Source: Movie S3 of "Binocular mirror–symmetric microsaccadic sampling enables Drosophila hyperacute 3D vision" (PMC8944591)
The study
The authors image photoreceptors in the left and right eyes of living Drosophila melanogaster, and combine this with recordings, models and behaviour to study how the two eyes sample visual information.

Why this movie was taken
It belongs to the mapping of photoreceptor viewing directions. A head-fixed fly is lit through the head with infrared light (820 nm or longer, invisible to flies) and turned on a two-axis goniometric stage under a microscope with a high-speed camera. The sign looked for is the deep pseudopupil, a magnified virtual image of light-sensing rhabdomeres from neighbouring ommatidia. Right panel: greyscale camera view, labelled horizontal scans followed by vertical (pitch) steps; pitch is rotation in the sagittal plane. Left panel: map of horizontal against vertical angle (degrees), with headings Right (blue), Stereo (purple) and Left (red). The text gives 0.35° rotation steps. Genotype for this movie, scale bar and clock are not given. The last frame is almost black.

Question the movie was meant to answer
At which horizontal and vertical angles is the pseudopupil seen in the right eye, the left eye, or both?

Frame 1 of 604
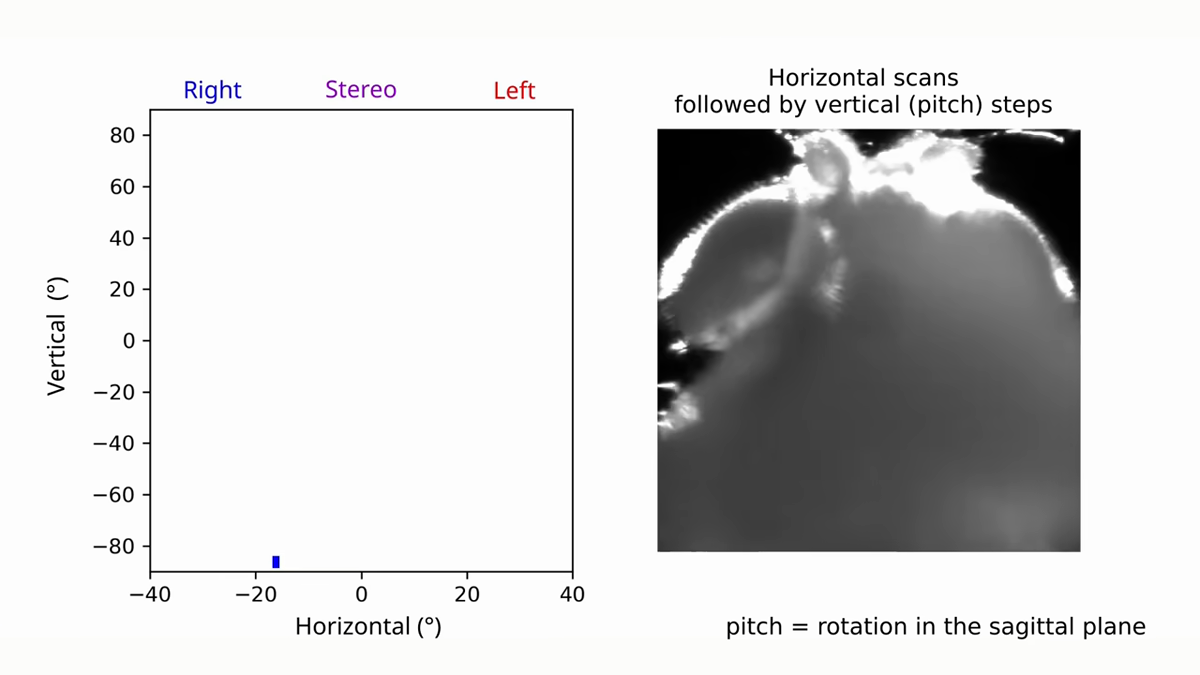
The system is the pair of compound eyes of a living fruit fly. Each eye has roughly 700 to 800 ommatidia, and under each lens eight photoreceptors, R1 to R8, hold their light-sensing membrane in rhabdomeres that act as waveguides. R7 and R8 are stacked, so seven rhabdomere tips form a trapezoid, each tip looking in a slightly different direction. Here the optics run in reverse: infrared light passes through the head, leaves through rhabdomeres and lenses, and neighbouring ommatidia aimed near the camera (about 18 in a similar infrared setup, PMC8894348) overlay their rhabdomere images into one deep pseudopupil. Its presence therefore shows that an eye has photoreceptors looking close to that line. Flies cannot see this infrared, so the scan should not itself drive phototransduction; head rotation tests a largely fixed anatomical layout.

The head starts pitched so far that the camera sees it from below, near −86° vertical and −16° horizontal, with the antennae at the far edge; the map assigns its only mark to the right eye. That eye is well exposed, its facets scalloping the bright outer rim, and a faint diffuse glow near its inner margin is probably the pseudopupil, though no separate rhabdomeres are resolved. I see no matching glow across the head, which fits a one-eyed sightline. Binocular overlap has yet to be tested.

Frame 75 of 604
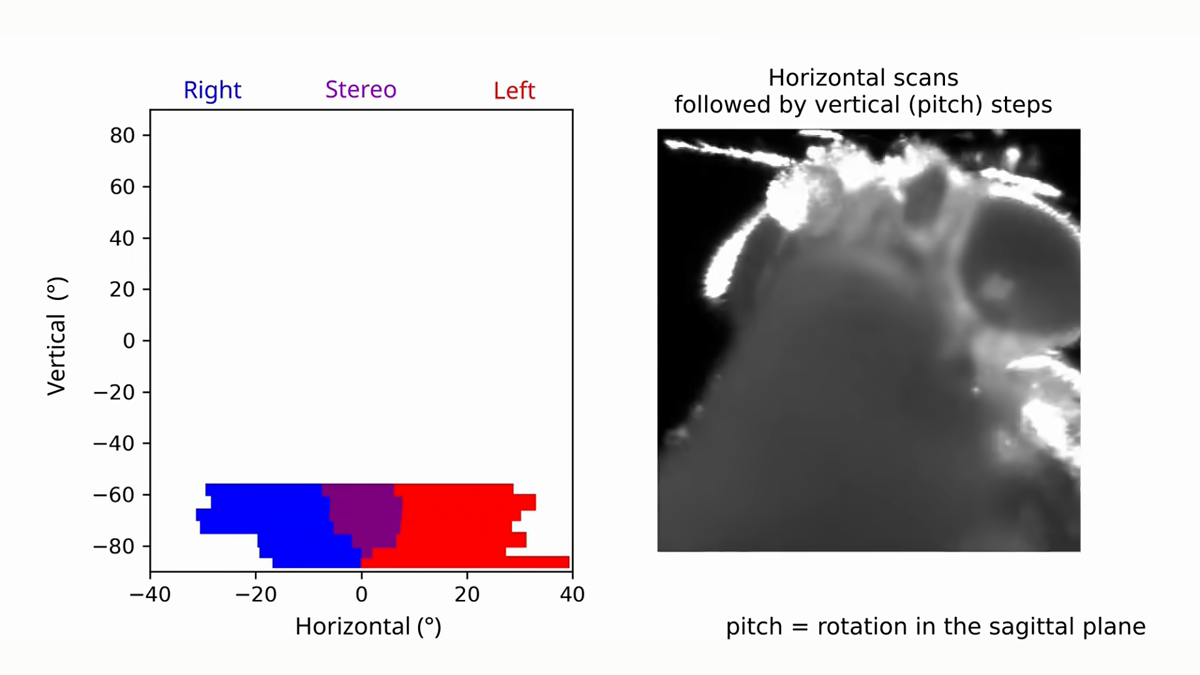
The two eyes begin to share sightlines as the head pitches from about −86° to −58°. Along the first sweep their fields only meet near the midline: the map passes straight from right to left at 0° with no shared strip. The next row has a sliver of overlap, which widens quickly and then more slowly to roughly 13°, from about −7° to +6°. Inner-margin ommatidia of each eye therefore look several degrees across the midline here, probably because lens curvature and rhabdomere position tilt their optical axes inward.

Now the left eye faces the camera with a compact, bright pseudopupil, while the right eye is nearly edge-on and shows none. The glow is sharper than at the start, perhaps because more ommatidia align with the camera, though focus or lighting could contribute. It sits well inside the left eye, so the ragged outer limits near ±30° probably mark where sweeps stopped, not where monocular vision ends.

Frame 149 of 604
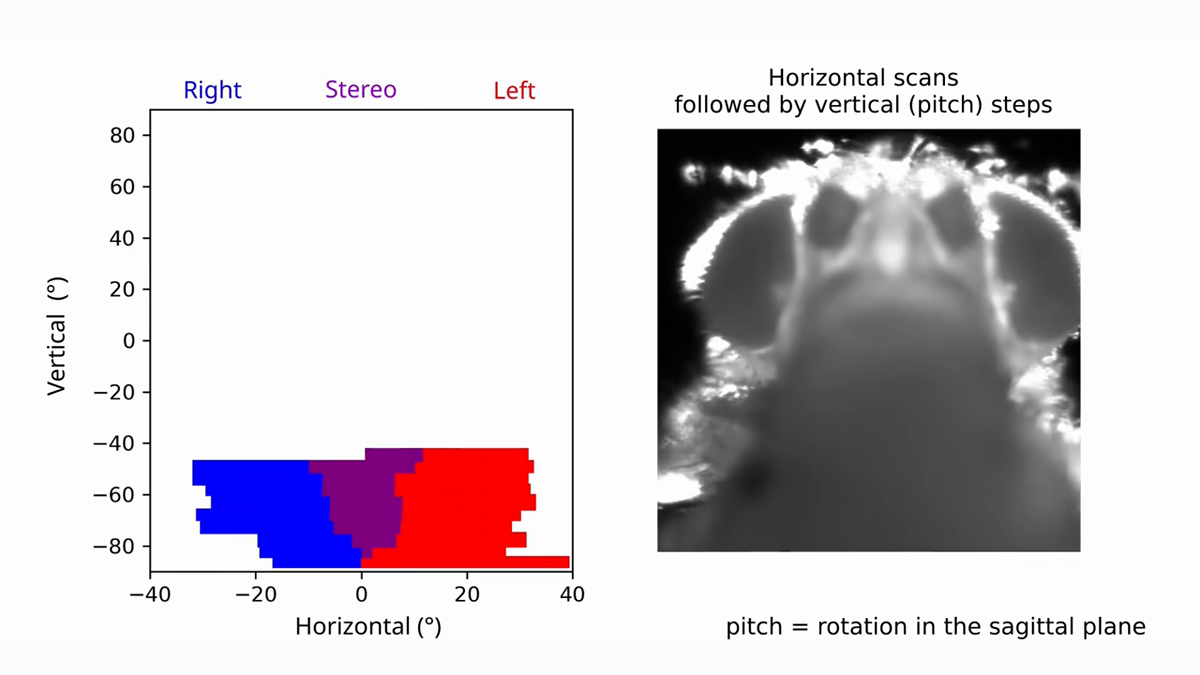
The two eyes now look along the same line: the head is turned straight ahead horizontally (about 0° to +1°) but pitched to −44°, so the camera looks up at the face from below, and each eye shows a pseudopupil at its inner margin, as both briefly did near −2° on the row before. The mapped overlap is thus visible directly. As the head turns, each glow passes from one set of ommatidia to the next. It sits well inside the left eye at about +25°, closer to the inner rim at +13° with the right eye blank, and at that rim when the right eye's glow appears opposite. The stereo border is thus probably where an eye runs out of inward-looking ommatidia, or where head cuticle hides them.

The shared strip broadens to about 20° near −49°, from −10° to +10°; the row now being scanned already turns binocular at about +12°. The near-symmetric widening suggests matched inner-margin curvature in both eyes, although marginal glows are faint and scoring could shift these borders slightly.

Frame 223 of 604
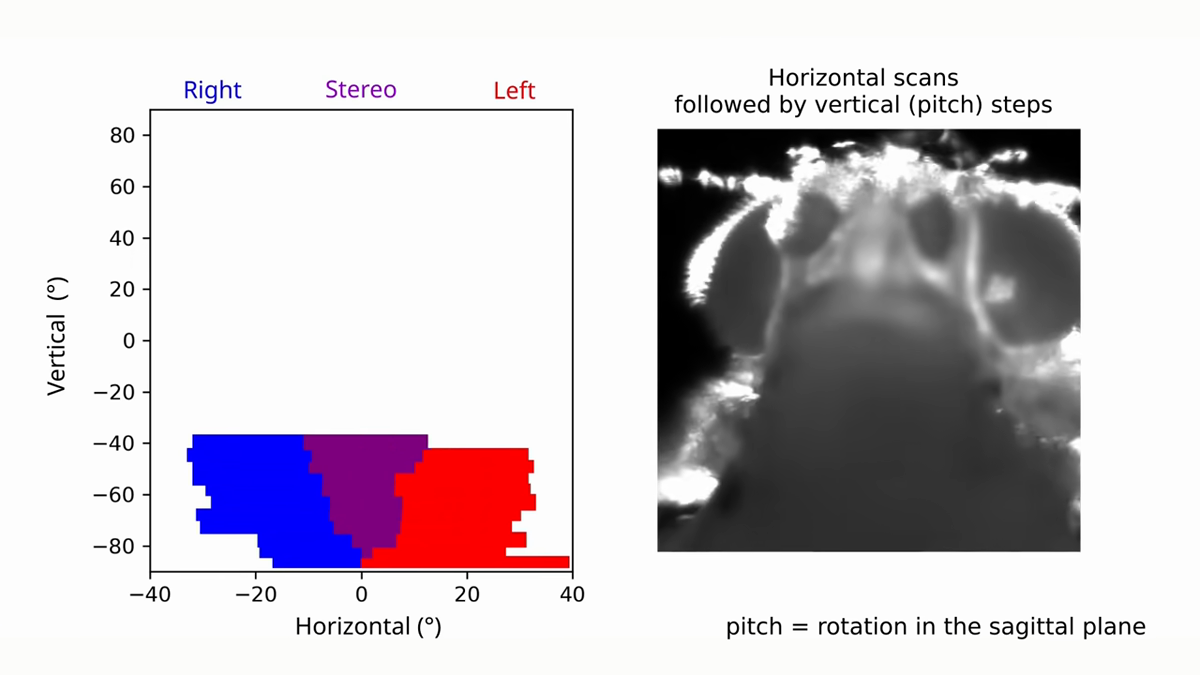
The right eye now shows the mirror image of the left eye's behaviour, so the shared field has matched boundaries. As the head turns to about −12°, the right eye keeps its pseudopupil just inside its inner margin while the left eye goes blank; by −25° the glow lies deeper, among ommatidia that look more to the side. One pitch step later, near −39°, the return sweep reverses this: the glow moves back toward the inner margin, both eyes show one near 0°, and then the left eye's moves inward. This reversal fits a fixed map of optical axes. The glow's lobed outline probably reflects superimposed rhabdomere tips, though they are not cleanly separated.

The shared strip spans about 22° near −44° (−10° to +12°) and at least 23° in the current row, so it is still widening, but gently. At about +12° the map still scores stereo although I can distinguish only the left eye's pseudopupil, so this border depends on a very faint right-eye signal or on how it was scored.

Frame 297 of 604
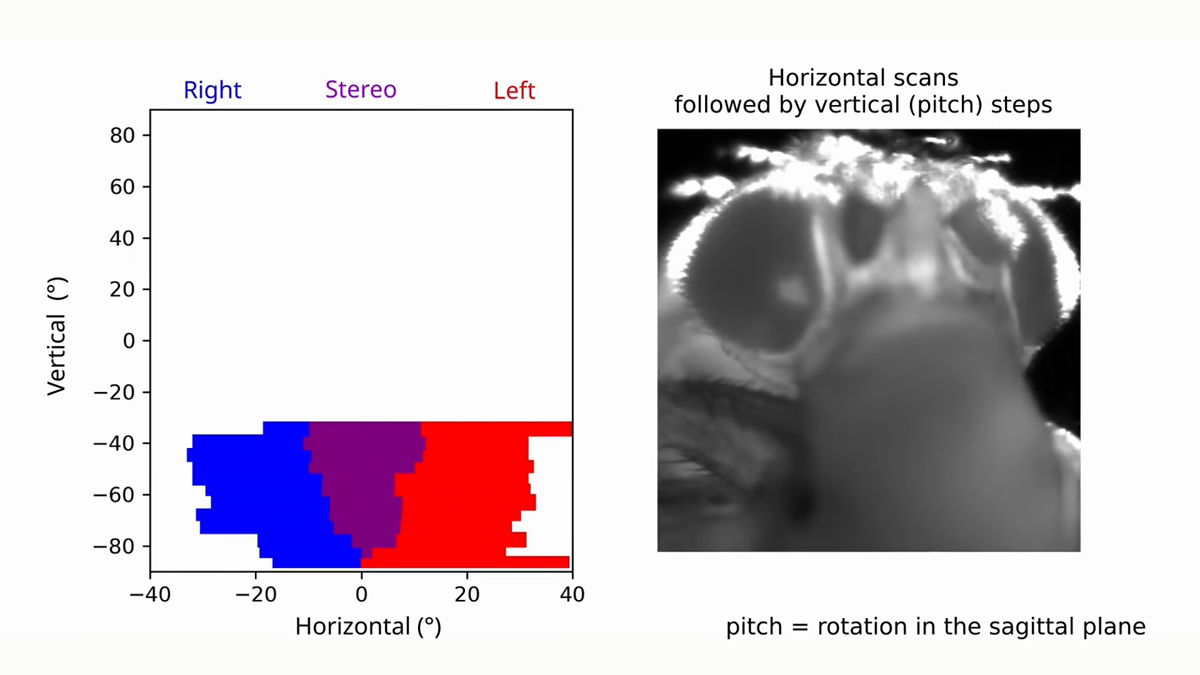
The shared field has stopped widening: the new row near −34° is binocular from about −10° to +11°, roughly 21°, against about 23° (−11° to +12°) in the row completed near −39°. The earlier "still widening" no longer holds. The 1–2° difference may be scoring, so I read this as a plateau, probably a band where the inner-margin ommatidia of both eyes keep a similar inward tilt.

The left eye still carries a compact pseudopupil deep within it as the sweep restarts beyond +32° and is mapped to +40°, which supports the idea that the outer limits near ±30° are sweep ends, not limits of vision. The image then slides inward across its ommatidia. Near −6° the right eye's glow is clear at its inner margin while the left eye keeps only a sliver at its rim; by −18° the right eye alone shows one. At +7° I cannot distinguish the right eye's partner signal, so the left-side stereo border remains the less certain one.

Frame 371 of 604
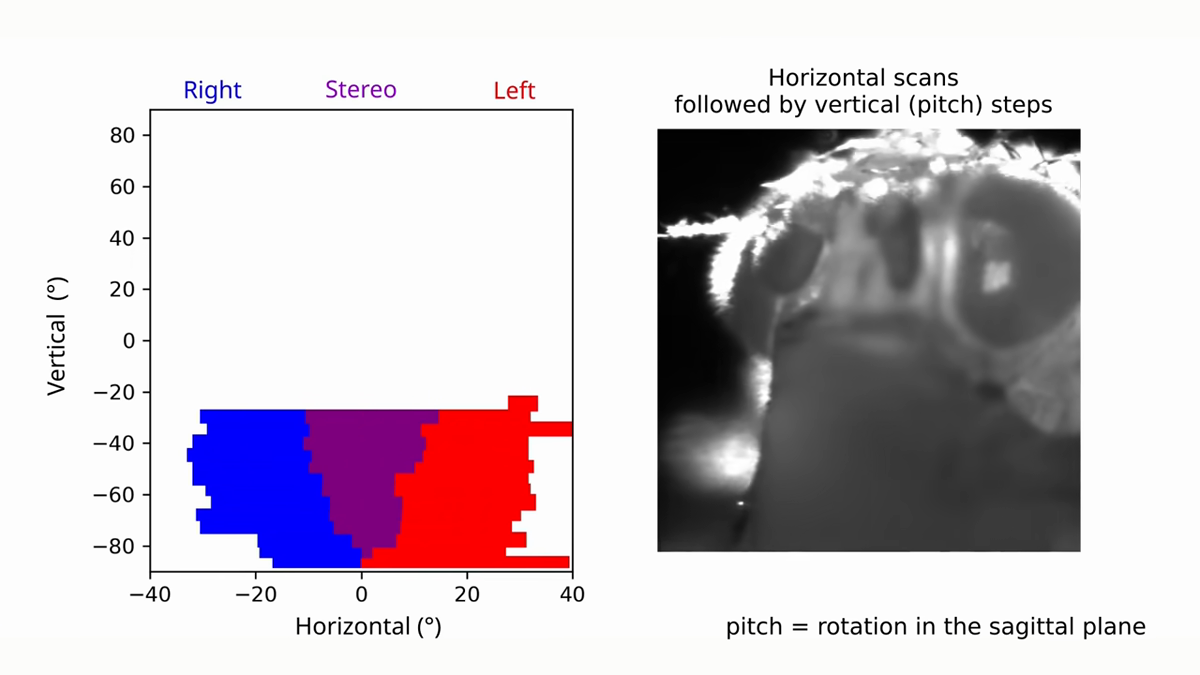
The shared field widens again, but on one side: the finished row near −29° is binocular from about −10° to +15°, roughly 25°, against 21° in the row before. The plateau I proposed is therefore too simple, since the right-side border holds while the left-side one moves out by 3–4°. The right eye's inner-margin ommatidia may reach further across the midline at this pitch. Alternatively, the two rows were swept in opposite directions, and a fading right-eye glow may be scored for longer than a reappearing one; muscles that shift the retina under the lenses by several degrees (PMC10103069) could also move one row's border.

The handover between eyes keeps its order. The right eye alone carries the pseudopupil near −30° and −16°, both show it at their inner rims near −3°, and by +24° only the left eye does. At +10° I see at most a trace in the right eye. The pseudopupil is now crisp enough to show a lobed trapezoid of partly separated rhabdomere tips, tilted about 50° from the vertical in opposite directions in the two eyes, so the eyes carry mirror-image rhabdomere layouts. The next row, near −24°, starts with this trapezoid well inside the left eye, as expected from fixed optical axes.

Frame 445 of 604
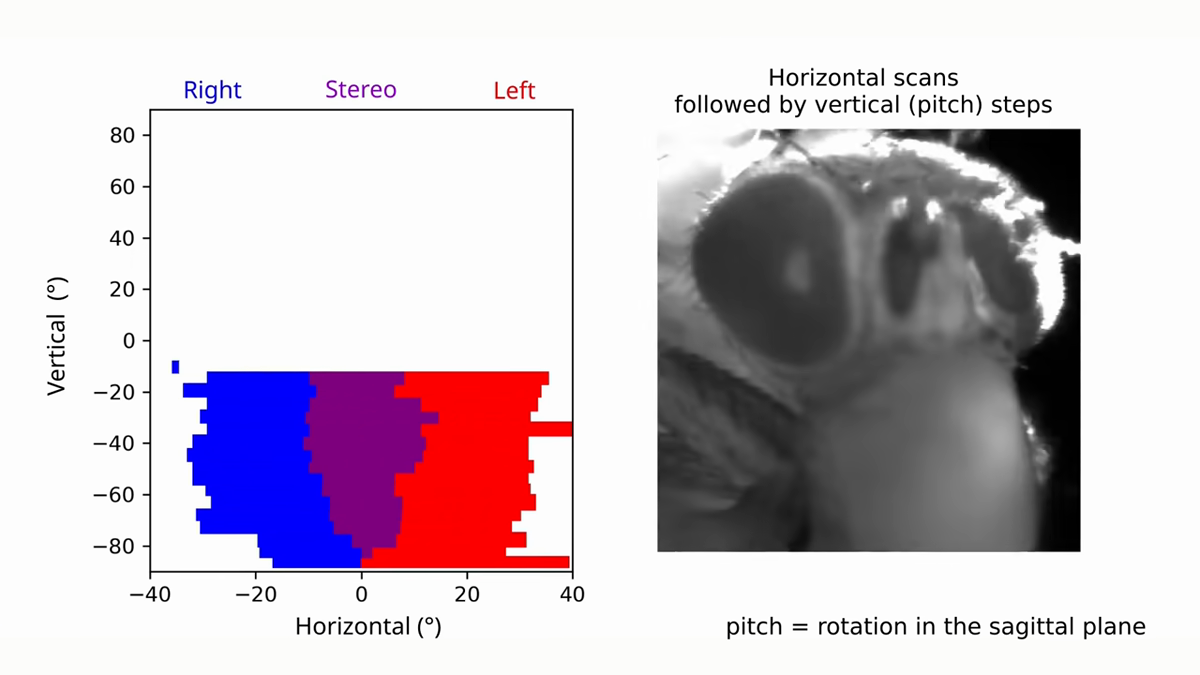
The shared field is now narrowing as the pitch approaches the horizontal. Both eyes view about 21° near −24° (−10° to +11°), only about 15° near −19° (−9° to +6°), then about 18° near −14° (−10° to +8°). The right-side border barely moves, while the left-side one retreats from the +15° reached near −29°. Probably fewer right-eye ommatidia look far across the midline at these pitches, though their weak marginal glow leaves scoring error possible. Sweep direction alone no longer explains the earlier bulge, because the −29° and −19° rows ran the same way yet ended their overlap at +15° and +6°.

The handover is otherwise unchanged: near 0° both eyes show a pseudopupil at the inner margin, the right eye's fainter, whereas at −12° only the right eye's is distinct. Now, near −35° horizontal and −10° vertical, the right eye alone carries a dimmer glow that is no longer a tilted trapezoid but stands upright, about 1.7 times as long as wide. The sightline has probably reached the eye's equator, where ommatidia with upper-half and lower-half trapezoids, mirror images of each other, superimpose into one elongated figure, as described in wild-type flies (PMC8894348).

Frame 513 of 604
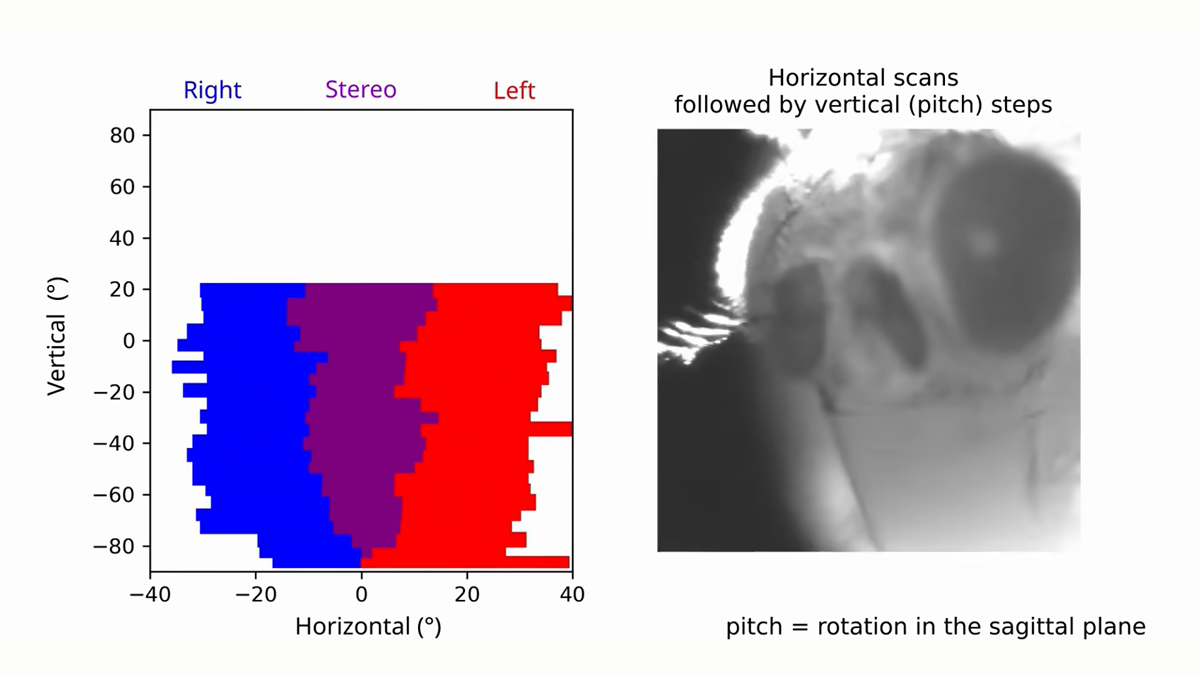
The sightlines cross the equator of each eye as the pitch passes through the horizontal. The pseudopupil stays elongated near −6° and −2°, then becomes compact again with its tilt reversed: the left eye's leans about 40–50° the opposite way by +10° to +20°, and the right eye's mirrors it. Ommatidia above the equator therefore carry the mirror image of the rhabdomere layout below it.

The shared field also re-expands, and this time both eyes contribute. Overlap shrinks to about 15° near −6° vertical (−6° to +8°), grows to about 28° near +14° (−14° to +14°), then falls to about 24° near +20° (−10° to +14°). The right-side border, steady in earlier rows, now moves too, so left-eye ommatidia probably aim further across the midline here, as right-eye ones do. Overlap therefore depends on elevation.

Near −13° on the +14° row, the right eye carries a clear pseudopupil inside its inner margin while the left eye keeps only a faint streak at its rim, which supports the wider border. The opposite border is weaker: at +7° on the previous row I see only the left eye's glow. The sweep now ends near +37° with a compact pseudopupil well inside the left eye, so monocular vision continues beyond the scanned range.

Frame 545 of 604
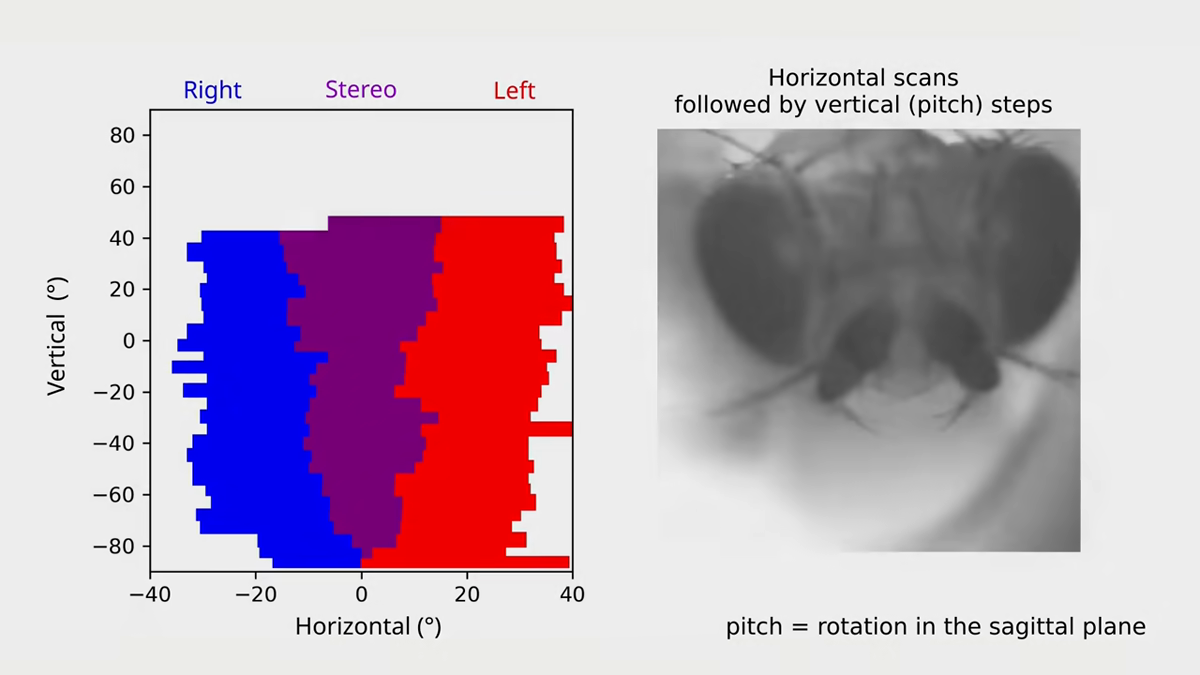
The two eyes now share their widest field so far, in front of and above the fly, and hold it over several pitch steps. After the dip to about 24° near +20°, overlap recovers to roughly 29° near +30° and +40° (−15° to +14° in the latter). Rows swept in opposite directions give similar borders, so this breadth is probably anatomical, with the inner-margin ommatidia of both eyes aiming across the midline. The reach of about 15° per eye is probably generous, since one pseudopupil pools several ommatidia; lens axes traced in other flies cross the midline by less than 10° (PMC12488493).

Near −6° on the +45° row, both eyes carry a pseudopupil at the inner margin, the left one pressed against its rim. Near −16° on the +35° row, the right eye's glow persists just inside its margin while I cannot distinguish the left eye's, as expected at the handover. The left-side border remains weaker: at +9° I see a clear glow only in the left eye, but by +6° on the +30° row the right eye's small glow is visible at its inner rim, so shared vision is seen directly at least that far. The present row is unfinished, and its overall dimming is a fade in the movie.

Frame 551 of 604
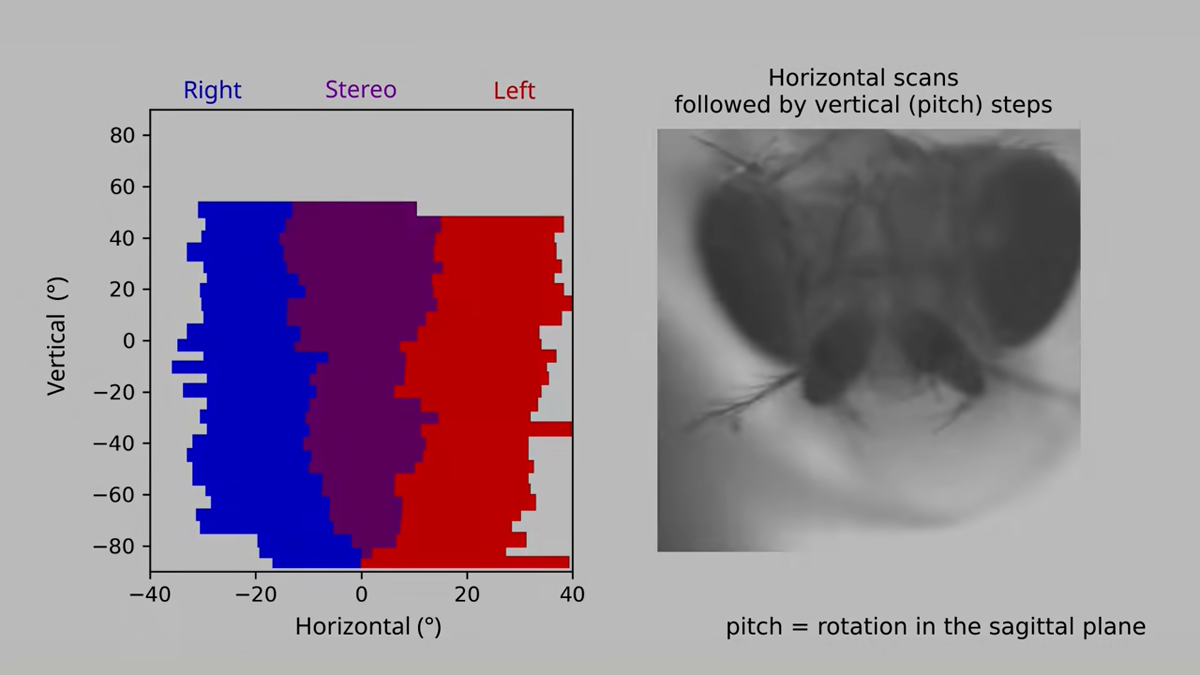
Both eyes still share their broad field at the steepest upward pitches reached, so the band of wide overlap extends further. The row near +45° closes with about 29° in common (−14° to +15°), matching the rows below it. The row near +51° turns binocular at about −13° and is still binocular at +10°, so at least 23° is shared there. Its right-side border has moved in by only 1–2°, within scoring error, so the left eye's inner-margin ommatidia probably keep most of their reach across the midline.

The handover keeps its order: near −11° the right eye carries a clear pseudopupil just inside its inner margin, whereas by +10° I can make out only a faint glow in the left eye. The map scores both angles as stereo although I cannot distinguish the partner eye's signal at either, so at this pitch both borders, not just the left-side one, rest on weak marginal glows, made harder to see by the movie's fade.

